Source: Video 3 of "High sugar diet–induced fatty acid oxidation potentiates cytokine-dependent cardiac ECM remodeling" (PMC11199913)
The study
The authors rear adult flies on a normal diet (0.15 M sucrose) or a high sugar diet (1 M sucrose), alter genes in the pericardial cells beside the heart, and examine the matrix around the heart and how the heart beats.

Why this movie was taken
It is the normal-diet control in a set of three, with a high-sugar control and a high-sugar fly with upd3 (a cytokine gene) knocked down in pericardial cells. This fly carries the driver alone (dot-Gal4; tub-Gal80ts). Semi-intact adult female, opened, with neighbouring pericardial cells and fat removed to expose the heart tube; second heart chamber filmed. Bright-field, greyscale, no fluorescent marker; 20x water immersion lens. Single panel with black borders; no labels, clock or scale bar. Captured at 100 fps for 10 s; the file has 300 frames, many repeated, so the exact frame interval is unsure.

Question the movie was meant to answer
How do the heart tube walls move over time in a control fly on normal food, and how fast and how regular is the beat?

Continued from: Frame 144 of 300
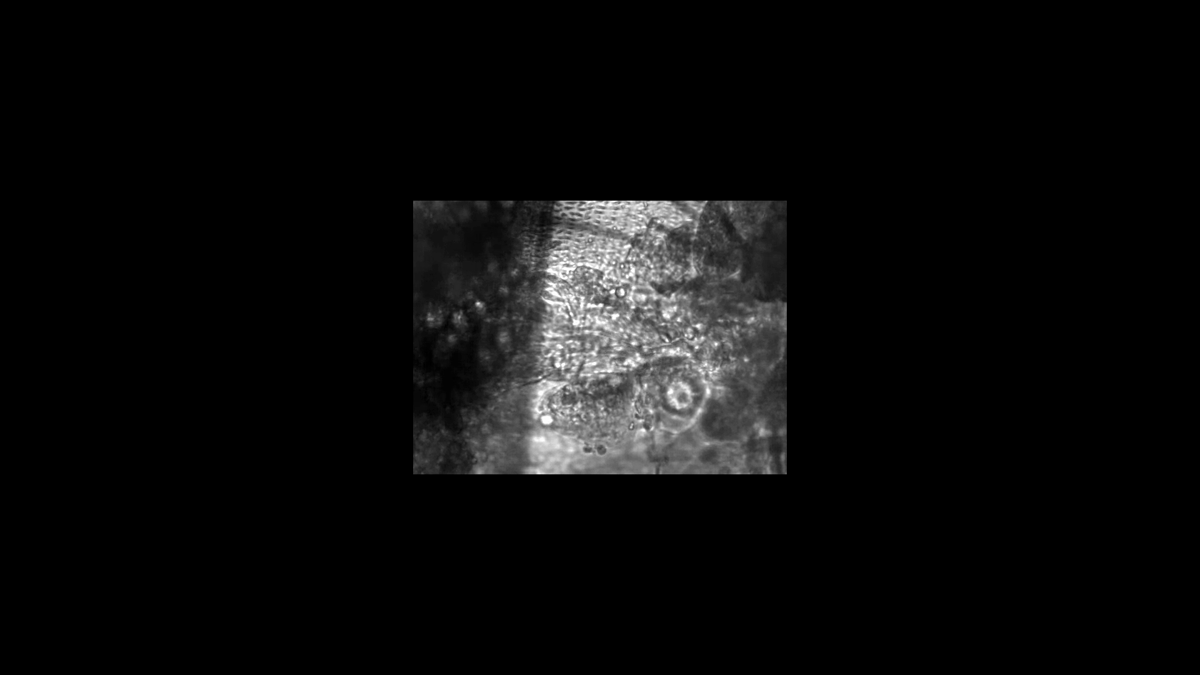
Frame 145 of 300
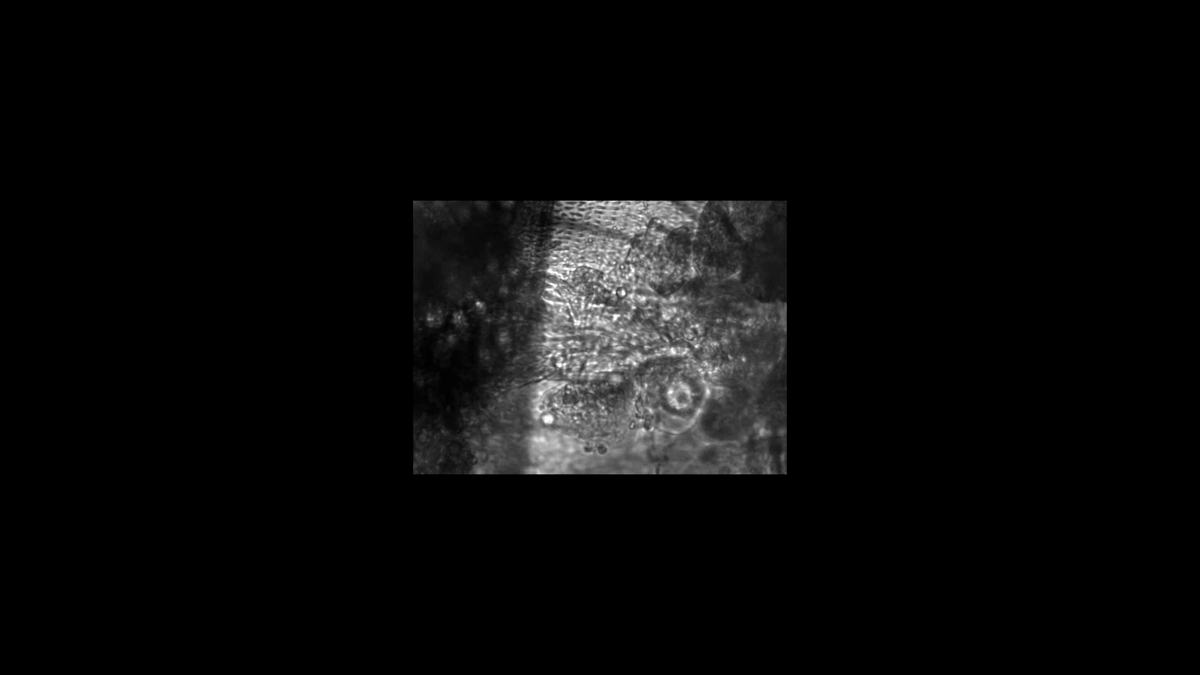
The heart is finishing its contraction: the stroke that began near frame 143 continues, but most of its displacement is already done. The flanking tissue tip edges slightly further over the pale oval body, the thin bright margin at the cleft sinks a little, and the margin beside the ringed body shifts slightly to meet it, so the region is still narrowing. The fibres slide toward their convergence, furthest at the opposite end, so they are also still gathered up lengthwise. This repeats the late-stroke step of frame 95, three beats earlier, so the order of movement within the stroke is reproducible. Cross-bridges are probably still cycling, with shortening slowed as tension approaches the load from stretched matrix and alary muscles.

The granular cell follows the fibres, along the heart and slightly toward it. Its inclusion looks smaller only because the whole picture darkens, so it gives no sign of a rebound. The flanking tissue has not withdrawn, so relaxation is not yet visible, and the step adds nothing on rate.

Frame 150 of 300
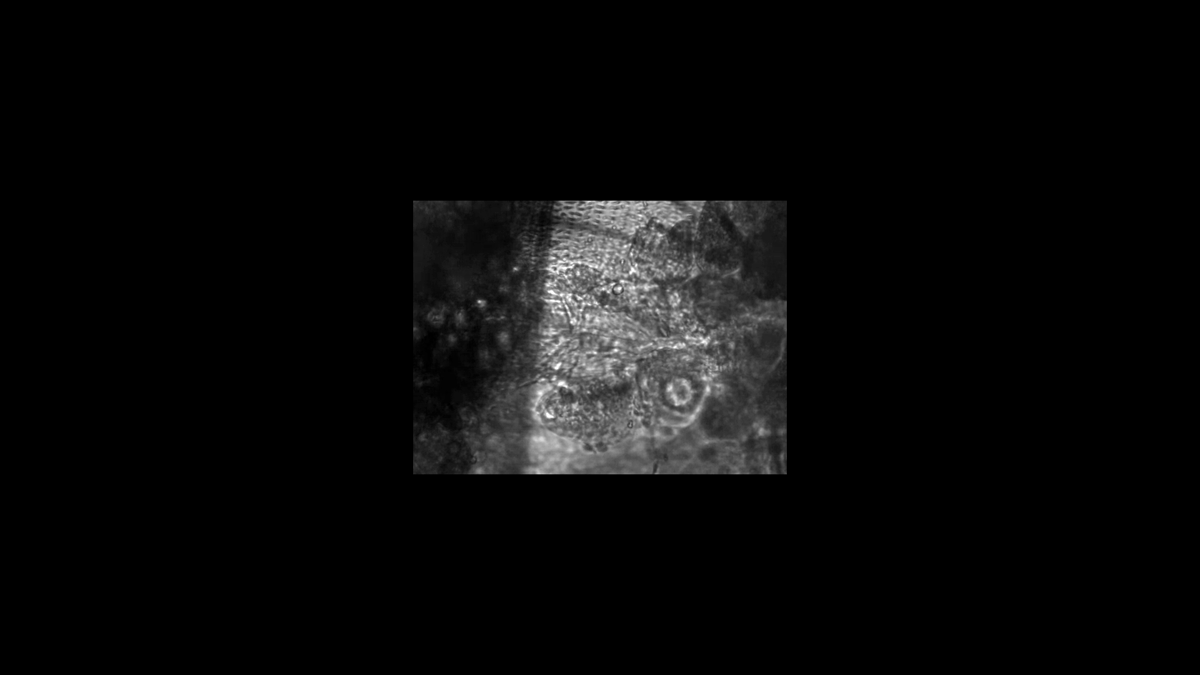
The heart ends its contracted hold and relaxes, with most of the recoil falling between frames 146 and 149. At 146 the tissue shifts slightly as a whole without opening. At 147 the flanking tissue draws back from the pale oval body, with no neck yet. By 148 the margin beside the ringed body is moving the other way and the fibres converge; by 149 the neck has sharpened, and smaller settling follows. Calcium is probably being cleared and cross-bridges detaching, so stretched matrix and alary muscles restore the resting shape.

The granular cell's inclusion stays bright at 147 and fades only as the neck forms, while the bright spot reappears on the cell's heart-facing edge. The same lag and tilt (or depth change) as in earlier beats suggest stable, compliant attachments. The droplet and ringed body swing back by similar amounts.

Contraction lasted nearly five frames, about 0.16 s if 300 frames span 10 s. This return comes about 17 frames after the last; the average over nine intervals is close to 16 frames, or just under 1.9 beats per second, with no interval more than about a frame from it.

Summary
The fly heart is a myogenic tube: pacemaker currents in its cardiomyocytes probably trigger calcium release and coordinated shortening, then calcium removal lets stretched matrix and alary muscles reopen the lumen. Notes cover frames 1–150; beat timing was followed through all 300. The heart repeats one sequence throughout. It rests for about 11–12 frames (0.39 s if 300 frames span 10 s) with its fibres drawn into a narrow neck, loses the neck within two or three frames (near 13, 28, 45, 61, 77, 93, 110, 126 and 143), stays contracted for nearly five frames (0.16 s), then recoils. In each stroke the flanking tissue and the margin beside the ringed body close on each other; in each return they part, fast at first and then slowly. That opposed motion makes the brief state systole. Its durations also resemble published wild-type ones (0.21 s systole, 0.39 s diastole [PMC3542070]), and in the wild-type normal-diet film of this study, where wall edges are visible, the brief state is the narrow one. Neighbouring cells and a droplet also swing sideways with each beat.

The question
Largely answered for timing. Returns near frames 1, 17, 33, 49, 65, 81, 97, 114, 130 and 147 are 15–17 frames apart. Over the whole movie the heart contracts 18 times, on average every 16.3 frames: 0.54 s, or about 1.8 beats per second if 300 frames span 10 s. Onset intervals run from 15.4 to 17.0 frames, with a spread near 3% of the period and no skipped or extra beat. No frame is an exact repeat, but finer jitter is lost at this sampling. The walls move inward from both sides, yet overlapping tissue hides clean lumen edges, so diameter and fractional shortening remain unmeasured. One control fly cannot show a diet or upd3 effect.

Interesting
1. The granular cell lags the heart. Two frames after mid-relaxation the fibres have covered about four-fifths of their return, but the cell keeps roughly 70% of its displacement and takes some four frames more to settle (65, 116, 150). Compliant matrix may couple them. The lag is fairly secure; its cause is a guess. Its inclusion's slow brightening before strokes is mostly flicker of the whole picture and carries little weight. Test with labelled membranes and collagen (Pericardin), fast volumetric imaging and matrix knockdown.

2. Just before the two sides part, they and the ringed body shift together (16, 64, 146), so the sideways swing starts to reverse before this stretch opens. A neighbouring segment relaxing first, or alary tethers, could pull it. The shift recurs but is small; its source is uncertain. Test by filming adjacent chambers at the full frame rate with a calcium reporter.

3. Late in the stroke the fibres slide lengthwise toward their convergence, furthest at the opposite end (15, 95, 145), so this stretch is gathered up along its axis. Ventral longitudinal muscle may shorten with the circular myofibrils. The sliding is fairly secure; its source is uncertain. Test with labelled myofibrils and simultaneous lumen imaging, for example by optical coherence tomography.

